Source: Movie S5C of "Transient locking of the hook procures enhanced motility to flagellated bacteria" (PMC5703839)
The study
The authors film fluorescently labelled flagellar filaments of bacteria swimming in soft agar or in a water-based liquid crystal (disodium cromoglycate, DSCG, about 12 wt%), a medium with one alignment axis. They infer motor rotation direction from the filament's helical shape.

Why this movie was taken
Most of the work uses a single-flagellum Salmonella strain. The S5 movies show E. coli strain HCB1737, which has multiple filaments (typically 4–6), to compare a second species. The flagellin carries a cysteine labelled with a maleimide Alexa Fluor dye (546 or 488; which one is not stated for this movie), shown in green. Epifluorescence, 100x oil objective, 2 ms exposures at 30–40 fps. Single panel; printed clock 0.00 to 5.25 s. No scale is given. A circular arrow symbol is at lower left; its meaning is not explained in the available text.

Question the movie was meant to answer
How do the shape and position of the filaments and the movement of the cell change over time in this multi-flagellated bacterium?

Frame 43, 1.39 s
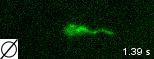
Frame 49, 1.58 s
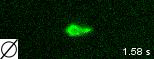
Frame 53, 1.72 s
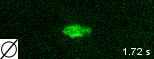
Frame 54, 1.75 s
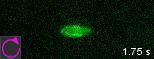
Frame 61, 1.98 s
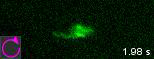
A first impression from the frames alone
Each counterclockwise-clockwise-counterclockwise cycle acts as a toggle: only the switch into clockwise moves the filaments to the other end. Seen: twice the bundle collapses during a crossed-out interval and regrows at the opposite end (frames 43-61 and 97-116). When the solid arrow changes directly to the dashed arrow (frames 70 and 127), the tail stays where it is and reaches farther behind the body. Travel therefore reverses once per full cycle, and two cycles restore the original arrangement while the body keeps its axis. Established elsewhere: clockwise torque can convert normal filaments to compact right-handed forms, and relaxation restores the normal form. Inference: the return conversion may not reverse the path of the first because the filaments have already passed the body when they lengthen. The outcome would then depend on history, not only on motor direction. A multi-filament cell could back out along its track without tumbling. Limits: two cycles in one cell, with motor direction inferred from shape and the authors' symbols.

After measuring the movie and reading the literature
Only one motor switch moves bacterial tail across
In this one swimming bacterium the tail of filaments changed ends at both switches into clockwise rotation and at neither switch back, which is the one-way behaviour the source paper already reports as a main result.

What could not be tested comes first. Motor direction is the authors' label, read from filament shape; neither the hook nor single filaments are resolved; and no plain-buffer comparison is available.

What is seen is one E. coli going through two cycles. The tail changed ends at 2 of 2 switches from counterclockwise (CCW) to clockwise (CW) and at 0 of 2 switches back. It reached 39.8 px to the right of the body centre, vanished by frames 49-52, then reached 28.7 px to the left; the second cycle returned it to the right, ending at 39.3 px. At frames 70 and 127 it stayed on its side and lengthened by 4-5 px, as expected if a tight curly helix relaxes to the normal form. Travel reversed once per cycle. The body axis did not turn and summed light was kept across both collapses, so this is neither tumbling nor defocus.

In five other movies, 0 of 12 CW-to-CCW changes and 5 of 11 CCW-to-CW changes moved the filament across. These movies are author-selected, scored by eye, and mostly single-filament Salmonella; an automatic check agreed only in part and failed in one.

Two results count against the reader. First, a cycle is not a dependable toggle: 6 of those 11 switches changed the shape but not the end, so shortening and then lengthening cannot by itself carry filaments past the body. Second, the switch is not the only route in multi-filament cells: the supplement describes a flip with no switch, driven by the moving body. That route is unlikely here, because the body is nearly still through both collapses. One result also sits awkwardly with the paper's scheme: in S5A the body nearly stops after the CW-to-CCW change.

The source paper reports the finding outright. CW-to-CCW switches leave the filament in place, CCW-to-CW switches can flip it (67 of 146 full reversals), the full cycle leaves the cell swimming the opposite way, and this E. coli strain is named as showing the flip. Figures 3 and 5 draw the sequence and Figure 6 the cases without an end change. The authors infer a temporarily locked hook. This movie can neither confirm nor exclude that; a bend between two helical forms is the main rival, which they argue against.

What remains unprinted is small: this cell's two consecutive cycles, and the whole visible tail crossing together in 2 of 2 events. Coordination between motors is possible, but a single filament would look the same. The finding is real and already a main result of its paper.

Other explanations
1. Reader's path-history idea: filaments shorten, pass the body, then lengthen, so the return does not retrace. It describes this cell, but shortening and lengthening are not sufficient: 6 of 11 CCW-to-CW changes in other movies gave shape change without end change (S4A 1, S4C 4, S2B 1). About 15% as the cause.
2. Bend at the junction of two helical forms pushes the filament over. The paper argues against it (180-360 degree reorientations; only about half of CW switches reorient). Not tested here; about 30%.
3. Passive 'hydrodynamic' flip by the moving body (supplement S1, Fig. S2). It is a real end change without a switch in multi-filament cells, so 'only the switch moves filaments' is not general. Against it here: the body is nearly still through both collapses and travel reverses afterwards. About 4%.
4. Filaments rolling round the body without a switch (PMC7326100). Against: tail length changes at each labelled switch. About 3%.
5. Body turning over, or defocus. Against: axis and summed light kept. Under 2%.

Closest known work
PMC5703839 (source, opened): same phenomenon, asymmetry and strain; it adds that the end change is conditional and attributes it to hook locking. New beyond it: only that this one cell does two consecutive cycles that restore its starting arrangement.
PMC7326100 (opened, passages): says wild-type E. coli swarm reversals involve normal-to-curly change on CCW-to-CW switching (citing Turner 2010), and adds reversals without a switch. Differs: swarms, non-switching mutant.
PMC7522084 (opened, passages): E. coli with always-curly filaments swims forward and backward; a contrast case.
PMC5711944 (abstract only): push-pull-coil in Pseudomonas putida, polar bundle.
Turner 2010 could not be opened under the id tried.

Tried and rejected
Defocus, splicing and body rotation. Symbol detection first looked in the wrong corner for S5A and S4A; redone. The first tail-extent measure was thrown off by noise at the right edge; replaced. The automatic edge check in other movies was only partly usable: valid for S4A, mixed in S4C dashed segments and S2B, failed in S2A. No absolute lengths: the movie has no scale.

